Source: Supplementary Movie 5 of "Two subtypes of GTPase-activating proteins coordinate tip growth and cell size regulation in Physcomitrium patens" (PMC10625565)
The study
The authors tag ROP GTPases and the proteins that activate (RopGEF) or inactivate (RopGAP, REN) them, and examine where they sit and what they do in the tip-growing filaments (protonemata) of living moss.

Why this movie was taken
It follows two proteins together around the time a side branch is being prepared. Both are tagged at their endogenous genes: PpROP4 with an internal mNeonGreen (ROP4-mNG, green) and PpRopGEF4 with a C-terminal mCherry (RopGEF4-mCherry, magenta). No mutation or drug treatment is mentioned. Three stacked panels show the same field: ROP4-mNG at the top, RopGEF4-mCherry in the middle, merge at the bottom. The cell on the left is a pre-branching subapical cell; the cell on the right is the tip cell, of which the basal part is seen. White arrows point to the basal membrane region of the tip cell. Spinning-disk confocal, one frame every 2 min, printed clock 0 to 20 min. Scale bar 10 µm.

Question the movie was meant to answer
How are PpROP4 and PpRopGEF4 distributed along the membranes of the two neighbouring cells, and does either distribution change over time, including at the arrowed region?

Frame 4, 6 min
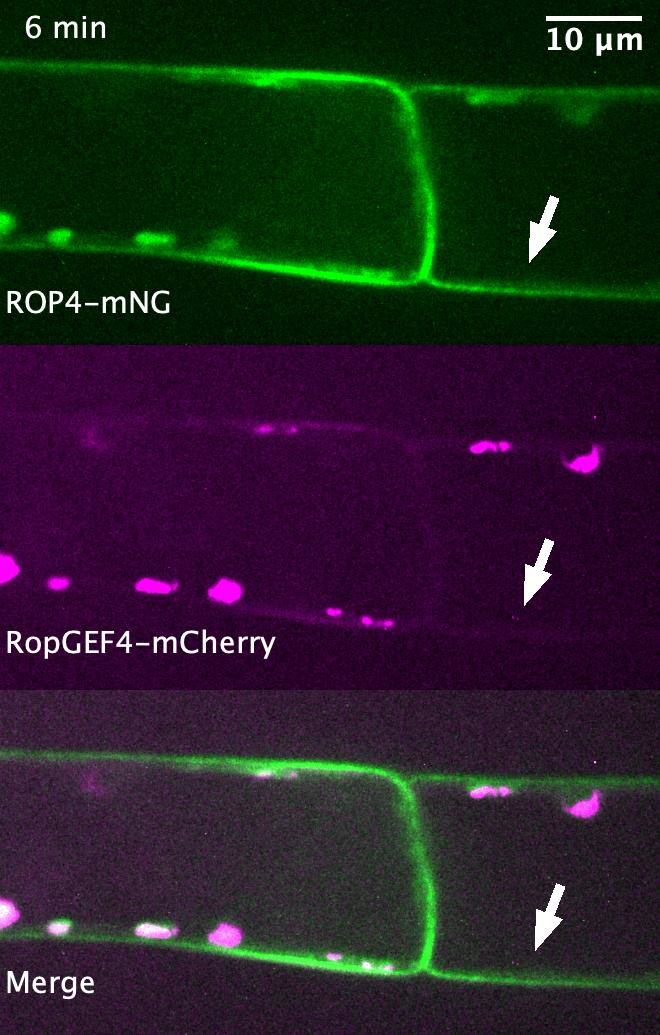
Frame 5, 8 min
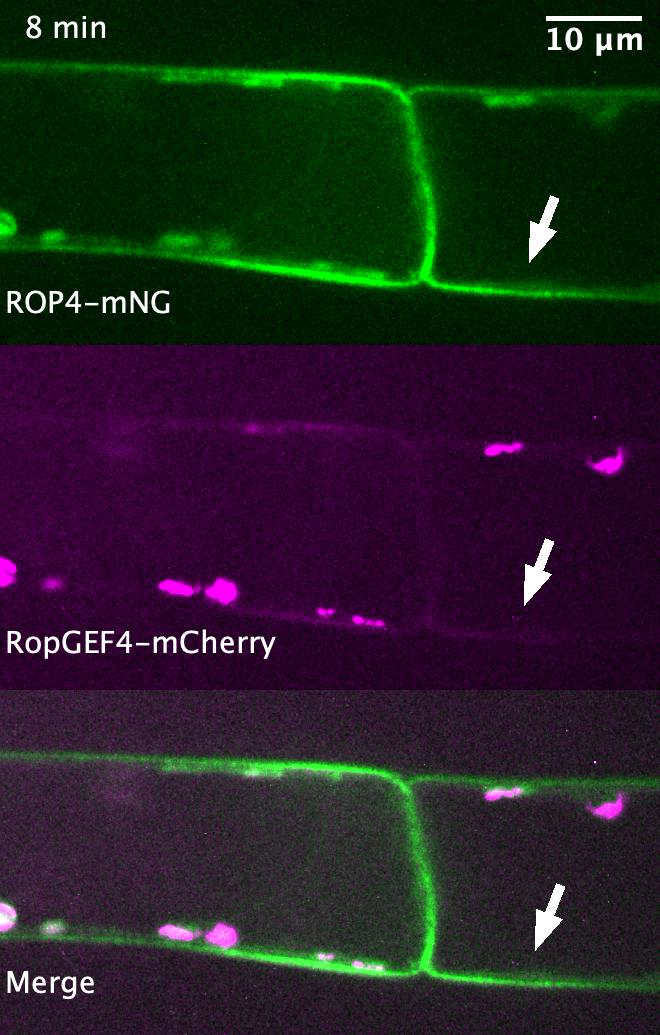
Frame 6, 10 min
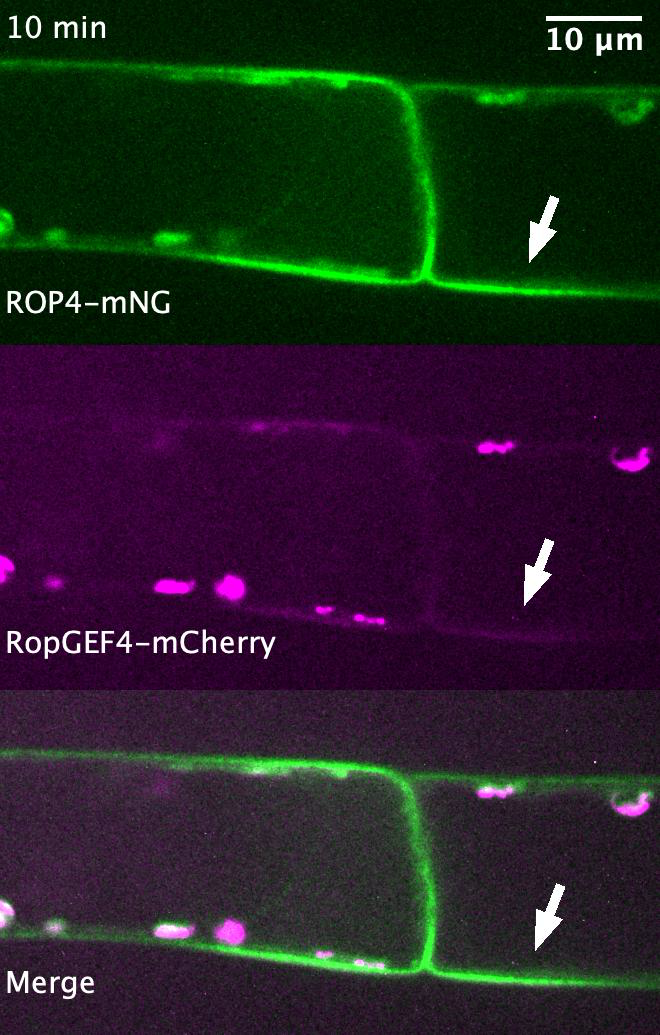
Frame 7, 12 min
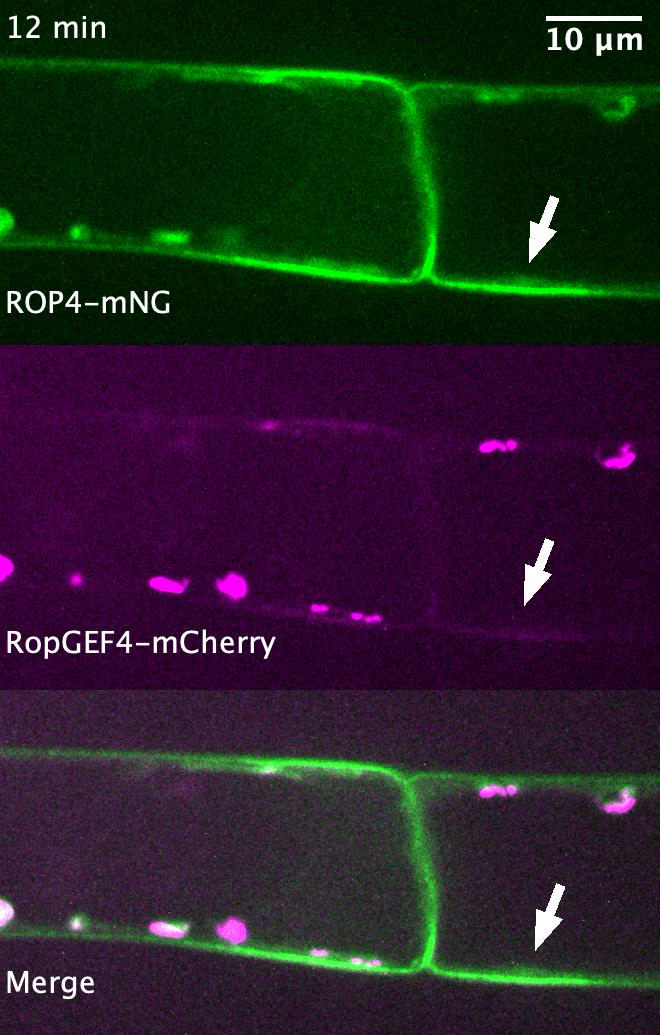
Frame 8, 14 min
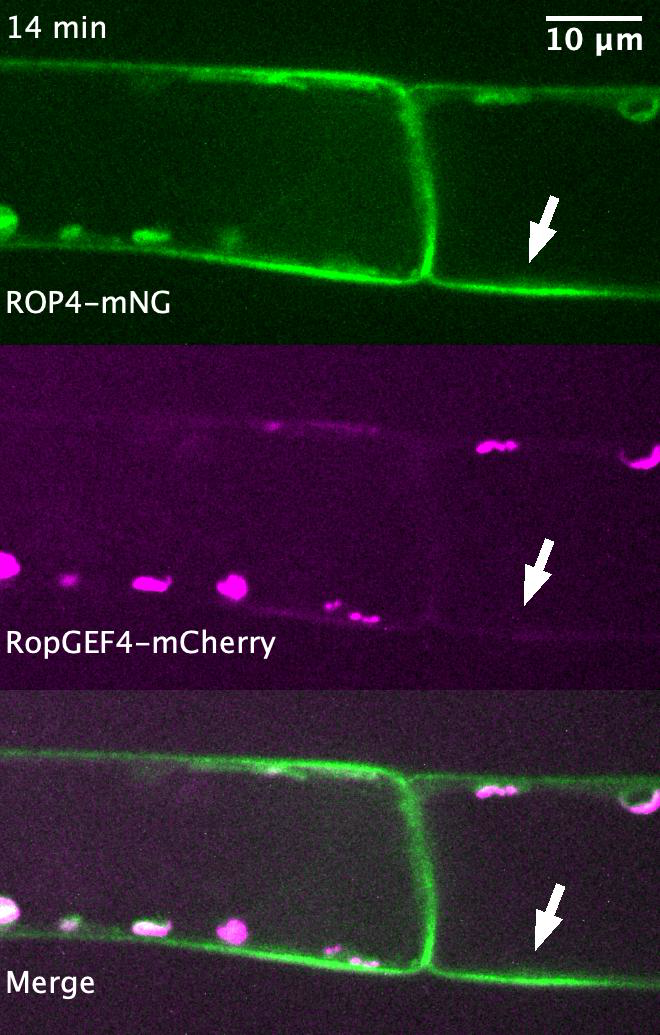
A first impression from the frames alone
Transient one-sided ROP4 and RopGEF4 domain at the base of the tip cell, without outgrowth. Seen: ROP4 on this flank is weak and even at 0-4 min, rises beside the cross wall at 6 min, is strongest and longest at 12 min, and is near baseline by 18-20 min. A faint RopGEF4 line appears along the same stretch from 8 min. The opposite flank and the subapical domain stay steady, which argues against focus drift or global brightening. Known: moss branches usually emerge near a cell's apical end, so a basal polarity domain is unexpected. Inference: the basal cortex can briefly assemble the GEF-ROP module and then shut it down, as an abortive or exploratory polarity site, a response to the neighbour's branch preparation, or part of a recurring cycle.

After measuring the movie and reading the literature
Brief polarity-protein patch at moss cell base
In one filmed moss filament, a growth-switch protein and its activator gather for about ten minutes on one side of the base of the tip cell and then fade without a bulge, an event the source paper already reports and plots.

What cannot be tested comes first: the movie has one focal plane, no neutral membrane marker, no sensor for active ROP and only 20 minutes, so nothing here shows cause, activity or recurrence.

What is seen is one event in one filament. The basal flank of a moss tip cell, away from the growing apex, briefly gathers the polarity GTPase ROP4. The signal rises from 6 min, peaks at 12 min at 2.2 times its start and is at baseline by 18-20 min; summed across the line the rise is 2.6-fold. The peak is underestimated, because the display clips. The activator RopGEF4 draws a faint line on the same stretch, highest at 10-12 min, while null strips stay flat.

Two measurements count against a careless reading. The image drifts by about 4 pixels, furthest at the peak. All membranes share that drift, yet the other usable lines lack the pulse, so it explains neither the brightening nor a bulge. And the subapical membrane also carries red signal, at a red-to-green ratio like that of the flank, so bleed-through is not excluded by that comparison as I first wrote. The cross wall, with little red for its green, and the flank itself, where red halves between 10 and 14 min at nearly equal green, still argue that RopGEF4 is really there.

The patch also travels, from about 6 to 13 µm from the cross wall in ten minutes. In the one other movie opened, Supplementary Movie 6, RopGEF4 gathers at the tip cell's basal corner, peaks at 24 min and fades, with RopGAP1 peaking about 24-28 min later. There the patch retreats toward the corner, so travel toward the tip is one event of two, not a rule.

The observation is therefore confirmed. The interpretation is partly supported: a GEF-ROP domain appears and is lost, but whether it is abortive, exploratory, cyclic or a response to the neighbour is untested.

It is not new. The arrows mark it. The paper describes ectopic transient domains at the basolateral membrane of the tip cell, lasting several to tens of minutes and sometimes moving, and reads them as unstable ROP-RopGEF clustering. Fig. 2b shows this filament, Fig. 2c plots both proteins with a slanting kymograph, and Fig. 2f pools five ROP4 and ten RopGAP1 timings. Supplementary Fig. 1 shows only branch sites. Searches found nothing closer. What is left is the direction and speed of a single event.

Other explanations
1. Focus or stage drift, about 5%. For: the image shifts by about 4 px, furthest at 12 min, and the unaligned line narrows from 12 to 8 px as it brightens. Against: a shared shift should affect all membranes; after column alignment the width is 7-9 px throughout; summed signal still rises 2.6x.
2. Green bleed-through as the sole source of the red line, about 10%. For: the lower subapical membrane has red 16-26 at green 135-175, a ratio like that of the flank at its peak (20 at 152-158), so my earlier statement that it shows no comparable red was wrong; nearby chloroplasts or real RopGEF4 may contribute there. Against: the cross wall has red of only 4-7 at green 84-122; the flank has red 20 at 10 min but 11 at 14 min for nearly equal green (152 and 145) (green is partly clipped); Movie 6 has strong red before green. This rival would remove the RopGEF4 part only.
3. Passing chloroplast, about 2%. Against: a thin line about 14 µm long on the membrane.
4. Signal in the neighbouring cell, unlikely: it lies beyond the cross wall.
5. Response to the neighbour's branching, or one turn of a cycle: cannot be tested in 20 min of one filament.

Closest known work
PMC10625565 (opened; the source): same event, same filament, plotted. Left over: a direction and speed of travel for one event.
PMC10813580 (opened by keyword): effects of tags on ROP4 localisation in the same moss; no transient basal domain returned. PMC12630451 and PMC8133555 (abstract openings only, not opened): ROP functions in P. patens; review of ROP membrane domains. Yi and Goshima 2020 on ROPs in moss branching was seen only as a citation and not read. Further searches gave nothing closer.

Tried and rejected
Focus drift, global brightening, bleed-through, chloroplast passage and clipping were tested as above. Withdrawn: the claim that the brighter subapical membrane lacks a red line (a check shows that it has one). Rejected: a GEF4-before-ROP4 lead (GEF4 peaks one frame earlier, but ROP4 is clipped and Fig. 2c plots both at the same peak). Rejected: tipward travel as a rule (Movie 6 goes the other way). Local bulge rejected: the line shift is shared by the whole field. The dip at Movie 6 frames 25-26 in a check, and its 56 min RopGAP1 peak, came from a fixed trace losing the membrane; the patch is plainly there, and a line-following trace removes the dip and puts the peak near 48-52 min. The first Movie 6 trace hit its search edge.

